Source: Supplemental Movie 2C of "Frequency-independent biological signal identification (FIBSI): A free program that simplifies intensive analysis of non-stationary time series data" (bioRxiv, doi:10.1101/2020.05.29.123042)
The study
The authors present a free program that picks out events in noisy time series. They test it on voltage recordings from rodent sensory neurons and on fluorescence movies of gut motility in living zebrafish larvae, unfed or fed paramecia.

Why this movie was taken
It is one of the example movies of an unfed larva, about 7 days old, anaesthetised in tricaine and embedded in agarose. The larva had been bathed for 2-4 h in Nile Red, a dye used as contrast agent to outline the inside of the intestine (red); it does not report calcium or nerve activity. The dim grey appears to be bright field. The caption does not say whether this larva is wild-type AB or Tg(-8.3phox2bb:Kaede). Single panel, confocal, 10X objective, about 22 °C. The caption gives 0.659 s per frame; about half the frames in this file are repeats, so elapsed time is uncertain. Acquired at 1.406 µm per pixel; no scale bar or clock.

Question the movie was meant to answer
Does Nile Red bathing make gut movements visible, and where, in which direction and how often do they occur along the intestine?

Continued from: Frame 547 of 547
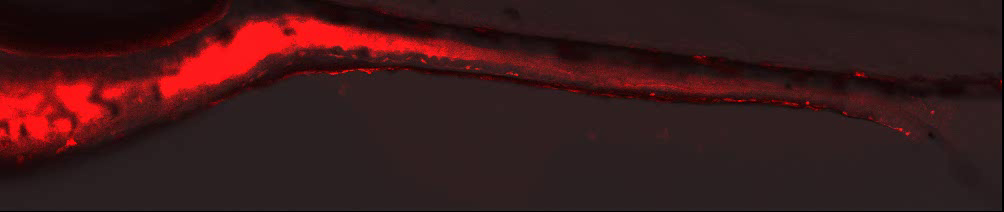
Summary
The larval gut moves its contents with two sets of travelling contractions that start near the bend between bulb and intestine; swallowed Nile Red outlines the lumen. All 547 images differ from one another, so 0.659 s per image (360 s in all) is probably right, although the file's timing remains nominal.

In frames 1–150 (0–100 s), squeezes, probably of circular muscle, pinched the rear bulb and ran mouth-ward at roughly 14–20 µm/s, with relaxation and refilling behind. Two emptied the front of the bulb (about frames 39 and 81–87). Some fluid was pushed mouth-ward and some probably slipped back.

In frames 150–420, the bulb waves became shallow and barely displaced fluid, but the mid-bulb kept thinning at intervals. By frames 427–547 it emptied deeply again. Meanwhile, the bend contracted strongly about every 80–100 frames, and the narrowing moved vent-ward at about 8–10 µm/s over 100–200 µm. Dense dye was carried ahead of it, then partly drew back. Dilute dye fills most of the distal lumen, where ventral bulges drifted vent-ward; near the vent one moved mouth-ward (frames 230–278).

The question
Yes, for most of the gut. Nile Red makes bulb and proximal intestinal movements visible; distal activity shows mainly as small shifts of the wall outline.

Bulb waves run mouth-ward. In the rear bulb they recurred every 26–29 frames (17–19 s, about 3 per minute) over frames 26–196. In the mid-bulb, thinning recurred every 30–48 frames (20–32 s, median about 25 s) throughout. Its depth, not just its timing, varied: from 9% of the dense-dye width (frame 305) to nearly complete (frames 72 and 108).

Vent-ward squeezes began near frames 20, 115, 205, 298, 400 and 488, about once a minute, with another bend contraction at 540. Work on larvae of this age likewise reports mainly mouth-ward bulb waves, vent-ward mid-intestinal waves and mixed rectal waves (PMC11611181), and regular vent-ward constrictions at 1–2 per minute without food (PMC8821699). One larva cannot establish typical rates.

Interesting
1. The bulb's rhythm persisted while its contractions faded and returned (frames 150–430). Timing and force may be controlled separately. Confidence is high for persistence and low for mechanism; tricaine may interfere. Calcium imaging of smooth muscle and pacemaker-like cells, with varied tricaine dose, would test whether excitation or contraction fails.

2. One region launches mouth-ward waves every 17–32 s but vent-ward waves only about once a minute, at roughly half the speed. In the first cycle a single contraction visibly split both ways (frames 17–40). Either one pacemaker is blocked on most cycles toward the vent, or two oscillators lie side by side. Confidence is high for the two rates and low for the cause. Longer recordings, and local silencing of muscle or neurons at the junction, would separate these.

3. At the bend, the ventral wall usually moved farther into the lumen than the dorsal edge, up to about 27 µm against 15 µm. Muscle force, wall stiffness or attachment to the body wall could be uneven. Confidence is moderate for the asymmetry in this plane and low for its cause. Imaging labelled smooth muscle in cross-section and from other angles would separate real asymmetry from viewing geometry.

